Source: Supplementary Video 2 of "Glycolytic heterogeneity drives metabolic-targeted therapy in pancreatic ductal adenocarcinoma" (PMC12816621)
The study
The authors compare glycolytic gene activity between pancreatic tumours and between pancreatic cancer cell lines, and test what blocking lactate dehydrogenase A (LDHA), the enzyme that makes lactate at the end of glycolysis, does to the cells.

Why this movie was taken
It is the treated half of a pair; Supplementary Video 1 is the untreated control. MIAPaCa-2 human pancreatic cancer cells were seeded sparsely in a glass-bottom 96-well plate and, 24 h later, given 5 mM oxamate, an LDHA inhibitor. Imaging is time-lapse brightfield with no fluorescent marker; images were flat-field corrected and lightly smoothed. Left panel: brightfield cells with tracks overlaid. Right panel: the tracks alone on black. Tracks were made by hand (Manual Tracking in FIJI); the colours appear only to tell tracked cells apart. The printed clock runs from 3.0 to 24.4 h over 129 frames, so about 10 min per frame; whether zero is drug addition or the start of imaging is not stated. Scale bar 100 µm.

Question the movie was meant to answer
How do the cells move over about a day in the presence of the LDHA inhibitor?

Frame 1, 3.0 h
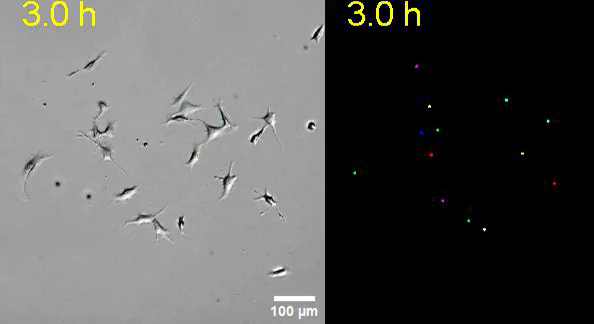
These are MIAPaCa-2 cells, a KRAS-mutant human pancreatic cancer line, crawling as individuals on glass. From other work, such cells move by polymerising actin to push out protrusions, gripping the substrate through adhesions, and using myosin to pull the body and rear forward, all at the cost of ATP. Cancer cells of this kind draw heavily on glycolysis. LDHA keeps it running by reducing pyruvate to lactate, which regenerates the NAD+ that an upstream step needs. Oxamate, a pyruvate mimic, competes for LDHA's active site, so the experiment asks whether cells can keep moving when that route is hindered, perhaps by leaning on mitochondria instead.

At 3.0 h the roughly twenty cells are mostly attached and polarised. Many are spindles, and others extend several thin processes, some about as long as a cell body or longer, so adhesion and the cytoskeleton are clearly working. Several cells touch in loose groups, but none form a tight epithelial sheet, which fits a mesenchymal-like line. One compact, rounded cell near the edge could be dividing, poorly attached or dying. The tracks are still single points, so speed cannot be judged, and without the control these shapes cannot be attributed to oxamate.

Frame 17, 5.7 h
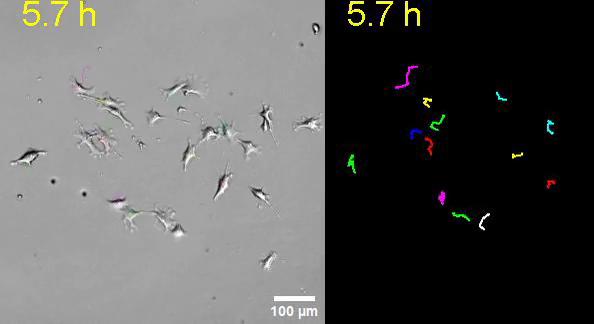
The cells are still crawling with the LDHA inhibitor present, so ATP supply and actomyosin turnover remain sufficient for motility, though the frames cannot show whether mitochondria, residual glycolysis or both pay for it. Their movement is uneven and not very persistent. The uppermost tracked cell stalls, turns and then runs, ending about 70 µm from its start near a neighbouring pair, while others double back and gain only 10-20 µm. This suggests that competing protrusions repeatedly reset the front.

The leftmost cell pulls in its long curved tail by about 4.8 h and re-forms as a short spindle, which needs rear adhesions to release and probably myosin contraction. In the lower group, two cells move apart but stay joined by a thin process.

The rounded cell near the edge has flattened and put out processes, so it was not dying, and no daughter pair is evident. A spindle cell at the upper edge has now rounded up, either entering mitosis or detaching. None of this can be attributed to oxamate without the control.

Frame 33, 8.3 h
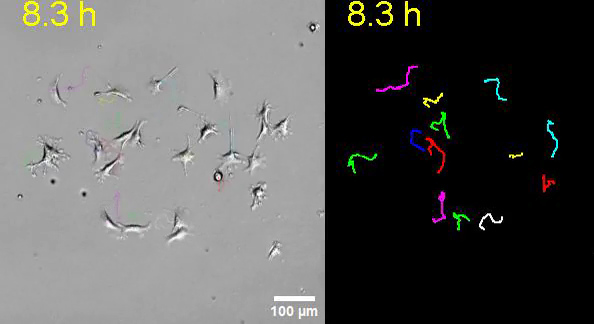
The cells are still remodelling and crawling, but in bursts rather than at a steady pace. One cell in the central-left cluster doubles back and then runs roughly 80 µm, while the central star-shaped cell hardly leaves its starting area. The leftmost spindle advances and spreads into a many-armed cell, replacing one axis with competing protrusions. Cell contacts are equally transient: a touching pair near the top separates to well over 100 µm, and in the lower group the thin bridge disappears as one partner meets a different neighbour end to end. This fits weak cell-cell adhesion, with traction probably winning over junctions.

The cell rounded near the upper edge lengthens at about 5.8 h and is pinched into two lobes between about 6 and 7 h, roughly an hour after it rounded. That looks like a cleavage furrow, so mitosis is now the likely reading there. It then looks like one compact body again, so a daughter may lie behind the other or outside the field, and failed cytokinesis cannot yet be excluded. A tracked spindle cell rounds up abruptly by 7.5 h and stays refractile at 8.3 h. It too is probably entering mitosis, though detachment is possible and no division is visible.

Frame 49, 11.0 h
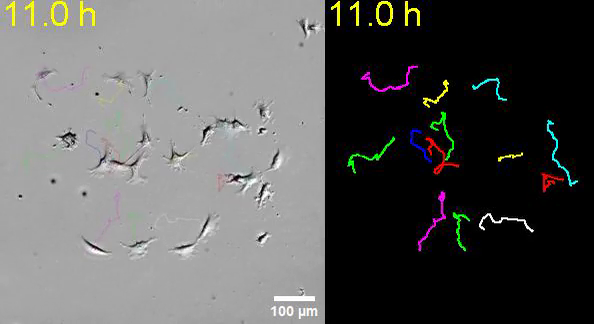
The cells keep polarity and traction with LDHA inhibited, and several now migrate more persistently. In the lower group, one spindle pulls away from its end-to-end neighbour and travels about 80 µm, while another cell advances about as far, roughly 30 µm/h. Sustained runs like these suggest one protrusion staying dominant while the rear keeps releasing. The central star-shaped cell still gains only about 25-30 µm, so motility remains heterogeneous. The leftmost cell moves about 60 µm and draws its arms into a compact shape.

The tracked cell that rounded by 7.5 h starts to flatten around 9.7 h and is elongated by 11.0 h. Two hours of rounding fits mitosis, but no daughter pair is clear and a crawling neighbour now crowds it, so temporary detachment remains possible.

The cell at the upper edge that was pinched in two at 6-7 h has respread, and by 11.0 h two bodies lie side by side with separate axes. Furrow first and two spreading bodies later make a completed division the best reading, although a neighbour arriving from outside the field would look similar. Adhesions and actin can therefore be rebuilt under oxamate, though any slowing needs the control.

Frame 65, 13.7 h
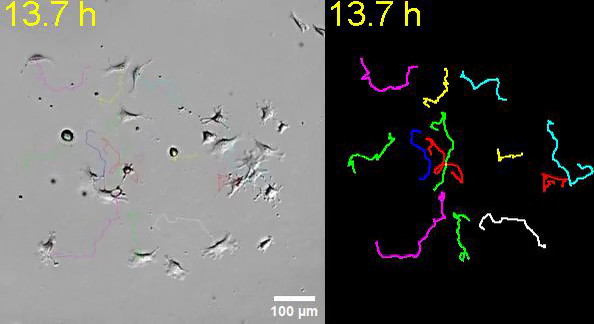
Several cells now give up polarity and round, while others keep migrating with LDHA still inhibited. The leftmost tracked cell, whose arms were already drawing in, rounds by about 11.5 h and is still round over two hours later. The slow central star-shaped cell retracts its arms, narrows to a spindle and is round by 13.2 h, and a tracked cell in the central-left cluster compacts with fine processes left attached. Adhesion disassembly with cortical actomyosin contraction probably drives this. Mitotic entry is plausible, but no daughters are visible, so mitotic delay, detachment or early death remain possible.

Motility persists elsewhere: the lower-left cell covers about 100 µm, nearly 40 µm/h, before spreading into several arms, probably as its single front breaks up. An untracked cell leaves the central-left cluster, and the far-right cell runs, then doubles back toward neighbours. In the lower group, one cell swaps its end-to-end partner for another, then lets go by 13.7 h, again showing weak contacts.

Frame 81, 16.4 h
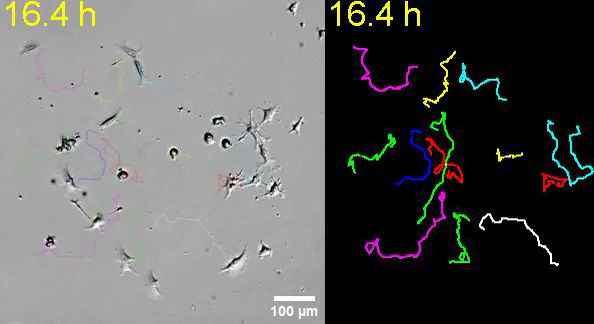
The population is splitting more sharply between migrating and non-polarised cells. The leftmost tracked cell, round for over four hours, becomes blebbed and irregular from 15.9 h, and by 16.4 h it is a granular cluster. The lower-left cell rounds by 14.5 h, then looks small and rough. Both fit strong cortical contraction with blebbing, either as a turbulent mitotic exit or as early apoptosis, and the shapes alone cannot separate these. The central, formerly star-shaped cell is still round after about three hours, and one from the central-left cluster joins it by 15.0 h.

Among the untracked cells right of centre, two round by 15.0 h, and a flat neighbour touching one of them then gathers itself in and is round by 15.7 h. The second sphere is therefore that neighbour and not a daughter, and the pair stays linked by a thin strand, probably a retraction fibre. The uppermost of the three loses its smooth outline by 16.4 h. Rounding in touching neighbours within an hour suggests a shared cause, such as local loss of adhesion, but chance is possible.

Elsewhere, traction persists: a central-left cell covers about 90 µm, some 33 µm/h, leaving a long thin process toward a neighbour, and the far-right cell turns and moves about 95 µm. Whether oxamate raises the frequency of rounding needs the control.

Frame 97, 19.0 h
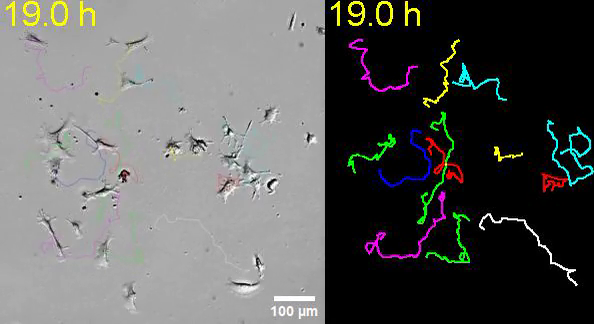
Most of the rounded cells are reattaching, so rounding with LDHA inhibited was largely reversible. The blebbed leftmost cell begins spreading by about 17 h and becomes a broad, many-armed cell, so blebbing there came before respreading and not death. The lower-left cell respreads too, opens into a V with two bodies at its arms by about 18 h, and parts into two separate cells by 18.7 h. This is the clearest sign of division so far among the blebbed cells: probably daughters that spread while still joined and then pulled apart by crawling.

The central cell breaks into two or three lumps at 17.0 h before it spreads, leaving a dark granule behind. Of the rounded neighbours to its right, the uppermost stretches out by 17 h and crawls off as a small star-shaped cell, while the other two open into a cluster whose crowding hides any division. One central-left cell remains round and irregular after about four hours, so delay, detachment or death is still possible there, and another cell rounds at the far-right group by about 18.2 h.

Meanwhile, a long-distance migrant in the lower right touches a neighbour from about 17.5 h and swings round, its tip still in contact at 19.0 h. Its broad front already faced away before they met, so contact inhibition of locomotion is only one possibility. The far-right cell loops back into its group, so turnover of the leading front continues.

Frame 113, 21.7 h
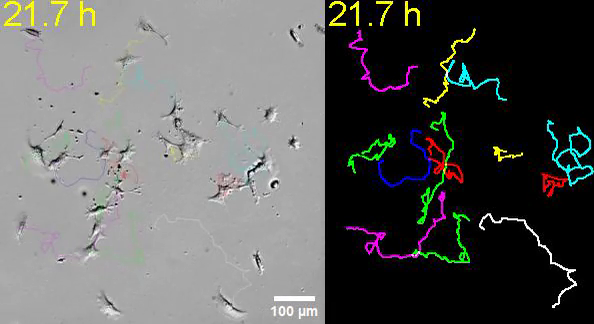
The rounded cells are completing recovery with LDHA inhibited, and some probably divided. The central-left cell, round for about five hours, opens at about 19.9 h and bristles with processes by 20.4 h. Then one body moves toward its upper neighbour and another moves downward, leaving granules between them. This fits a slow mitosis whose daughters rebuilt adhesions, with the granules perhaps shed blebs; crowding hides the cleavage, so damage to part of the cell is possible.

The two central clusters spread and merge into a long-armed group. Three rounded cells had stayed there, but at least four bodies are now present, one still small and round. Division of at least one is therefore likely, unless the round body is a fragment.

The lower-left pair separates, one cell crawling about 80 µm (roughly 30 µm/h). The lower-right migrant lets go of the neighbour it touched and continues away, also about 80 µm, behind the same broad front. That agrees with contact inhibition of locomotion, but simple persistence in the direction the front already faced explains it as well. By contrast, the far-right group stays clumped, and its round cell shows no daughters after about 3.5 h, leaving mitotic delay or detachment open.

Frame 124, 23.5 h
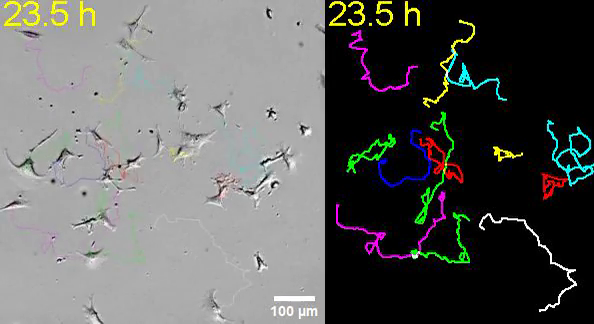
The cells are mainly dispersing and respreading, so adhesion and actin turnover still hold up late in LDHA inhibition. The central group that formed from rounded cells loosens: by 23.5 h one cell has moved clear above with the small round body still attached to it, and a spindle stands apart beside the rest. Four or five bodies now occupy the place of three rounded cells, which strengthens the case for division, though the round body never spreads and may be a fragment or a stalled daughter. The leftmost cell spreads broadly, with one very long process, and separates from its neighbour.

One isolated cell at the far right shows a crawling cycle clearly. It stretches from compact to spindle by 22.4 h, shortens by 22.7 h and ends roughly 40 µm away, probably as a protrusion grips and myosin pulls the rear in. The lower-left cell climbs about 55 µm, and the lower-right migrant slows to about 20 µm/h. The two uppermost cells come together after one turns back, so encounters do not always repel.

In the far-right group, neighbours extend thin lamellae, but the round cell remains round after more than five hours without visible daughters. That makes normal mitosis less likely; arrest, detachment or death remain possible.

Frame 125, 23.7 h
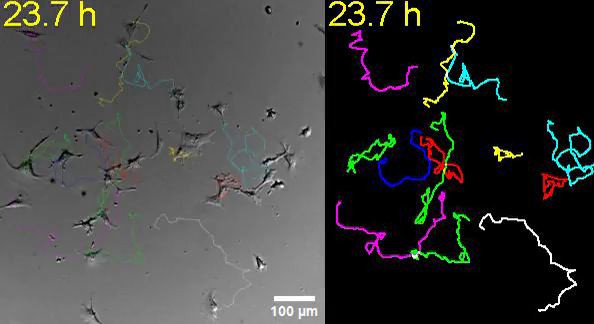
The far-right cell, round for nearly six hours, abruptly gives up that shape. Within these ten minutes it goes from a smooth sphere about 20 µm across to a lobed body about 30 µm long, so cortical tension no longer holds it uniformly. It could be dividing at last, blebbing as it begins to respread, or blebbing toward death; two clear daughters are not visible, so the cause stays open.

The other clear activity is in the upper cell of the central-left group. It changes from an oblique spindle to a forked shape, with a thin process reaching sideways by roughly 20-25 µm to a granule already lying there. About 2 µm/min is a plausible speed for actin-driven extension, so protrusion can probably still be fast after this long in oxamate, although the altered contrast makes the exact length uncertain. The body hardly shifts, since a new arm must grip before myosin can pull the cell after it.

Most other cells keep their positions, ten minutes being too short to travel far, and the leftmost cell keeps its wide, anchored arms. The whole field dims, cell-free glass included, so this is a change in lighting or image correction and not a sign of failing cells.

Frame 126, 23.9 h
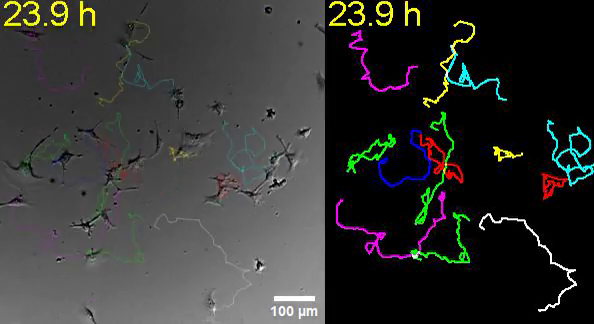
The cells mostly hold position over these ten minutes, as expected when little crawling distance can build up, and the changes are in protrusions and cell shape. The far-right cell that has just stopped being round lengthens further, to about 40 µm, with several refractile lobes of unequal size. Unequal lobes fit blebbing at the end of rounding at least as well as a pair of daughters.

The isolated untracked cell at the lower right draws in from a stretched wedge to a compact, refractile body. Cortical actomyosin contraction with loosening adhesions could do this, either as one phase of a crawling cycle or as the start of mitotic rounding; one frame cannot separate them. The small cell below the upper tracked pair, toward the right-hand group, likewise shortens from a tapered shape into a knot of short arms.

Elsewhere, arms stay anchored. The upper central-left cell keeps its fork, and the sideways process still meets the granule, so the extension was real and probably attached, though the body has yet to follow. The leftmost cell keeps its long arms, but the outer one straightens and swings roughly 10-15 µm, perhaps as its grip shifts. The continued dimming includes bare glass, so it says nothing about cell health.

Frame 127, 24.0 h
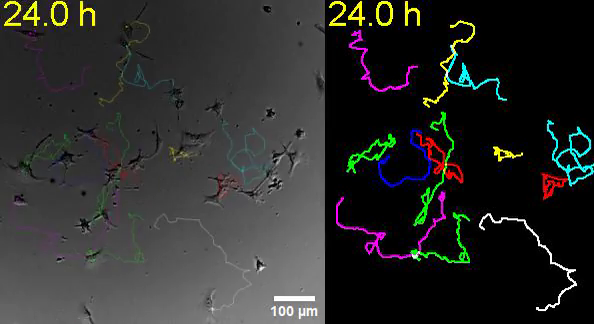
The lower-left tracked cell abruptly gives up its spread shape: a body with arms gripping the glass at 23.9 h becomes a small, compact one by 24.0 h, while its centre moves only about 5-10 µm. Collapse in ten minutes suggests that adhesions released while myosin contracted the cortex. Mitotic rounding would look similar, but this cell rounded and probably divided some nine hours ago, probably too soon for another mitosis, so brief contraction or detachment seems likelier.

The upper central-left cell shifts roughly 10 µm sideways toward its recent process, which supports my earlier reading that the new arm gripped first and the body then followed. In the lower central group, a many-armed cell draws its body into a knot of short arms, while the process linking it to its neighbour thins but holds. The far-right cell that recently stopped being round gathers its lobes into a tighter, irregular cluster, so its shape is still being worked by the cortex.

The isolated lower-right cell becomes tapered again, so its previous compaction was probably part of a crawling cycle and not mitotic entry. The knotted cell near the right-hand group also re-extends short arms.

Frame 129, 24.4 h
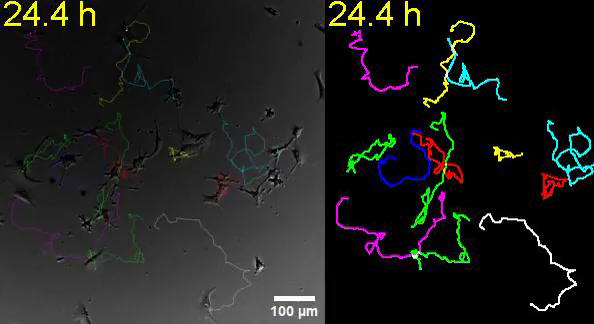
The cells end the movie still repolarising and crawling with LDHA inhibited. The lower-left cell, compact at 24.0 h, re-extends into a tapered spindle within twenty minutes and shifts roughly 10-15 µm. This supports a brief contraction over mitotic rounding, and requires new protrusion and grip. The lower-right migrant also gains roughly 15 µm.

In the far-right group, the compact cell at the top and the branched cell below it become joined by a thicker process, while the branched cell's partner keeps a long arm reaching down toward the cells below. Actin-driven extension and contractile pulling probably reshape these contacts together. The formerly round cell there ends as a knobbly, refractile cluster pressed against its neighbour, neither flattened nor resolved into two daughters. Its fate is open: other blebbed cells in this field respread from a similar state, but the movie stops too soon to tell. The upper central-left cell stretches toward the leftmost cell's long arm, although contact is uncertain.

Overall, motility, contact turnover and recovery from rounding persist throughout the movie, so this dose does not stop the motile machinery. Only the untreated control can show whether it slows it.

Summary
MIAPaCa-2 cells crawl singly, probably by extending actin-driven protrusions, gripping the glass and contracting with myosin. Oxamate hinders LDHA and so the NAD+ recycling that sustains glycolysis, yet the cells still paid for this cycle, perhaps with residual glycolysis or mitochondrial ATP; this line is highly glycolytic but keeps working mitochondria (PMC4598988). At 3.0 h most were attached spindles or many-armed cells. Until about 8 h they moved in bursts, doubling back and exchanging partners through brief contacts, and one cell at the upper edge rounded, was pinched in two at 6-7 h and respread as two bodies by 11.0 h. By then several cells made sustained runs near 30 µm/h. Between about 11.5 and 16 h, many cells lost polarity and rounded, and some blebbed, while others kept migrating. Most rounded cells respread by 17-21.7 h. The lower-left cell parted into two by 18.7 h, and extra bodies emerged from the central-left cell and the central group, so several probably divided. One far-right cell stayed round from about 18 h until it turned lobed at 23.7 h, and its fate is unresolved. From 21.7 to 24.4 h the cells dispersed, re-formed long processes and cycled between compact and stretched shapes. The late dimming affected bare glass too, so it says nothing about viability.

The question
The cells keep moving to the end, intermittently and very unequally. The lower-right migrant travels along a path of roughly 540 µm, about 25 µm/h on average, and ends some 215 µm from its start; the lower-left cell ends about 235 µm away. By contrast, the central, formerly star-shaped cell and one right-hand cell stay within about 70 µm. Turns, loops and rounding limit net travel. The tracks at 11.0, 19.0 and 24.4 h show this best. In the untreated companion movie, six tracked cells draw longer paths, at least 530 µm per cell by 19.0 h against about 330 µm for the thirteen treated cells. That points toward slower crawling in oxamate, but it rests on one field each, few hand-picked cells and hand-placed points, so it is a hint. In medulloblastoma cells, oxamate at 25-75 mM slowed migration and raised respiration (PMC5924392); the dose here is lower, and nothing in the movie reports LDHA activity.

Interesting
Rounding was common, clustered in time and often lasted two to six hours before respreading. It is not peculiar to oxamate: an untreated cell stayed round for at least five hours, blebbed and then respread. It could mean slow mitosis or partial loss of adhesion, which can round interphase cells through cortical actomyosin (PMC10165398). I am confident of the rounding, and fairly confident that some cells divided, but not of the cause in each. Imaging labelled chromatin and membrane with a death dye, in control, oxamate, washout and LDHA-knockdown cells, would separate these.

Long-range migrants coexist with nearly confined cells. This may reflect different metabolic reserves, cell-cycle stage or crowding. The difference is clear, its origin a guess. ATP:ADP and cell-cycle reporters, with mitochondrial inhibition, could test whether movers rely on respiration.

Contacts have different outcomes: the lower-right migrant left a neighbour it touched between about 17.5 and 19 h, whereas the upper pair converged by 23.5 h and the far-right group stayed connected by processes. Contact inhibition may compete with adhesion, but the migrant's front already faced away before contact, so my confidence is low. Scoring many collisions, with cadherin or Rac activity imaged, would test it.

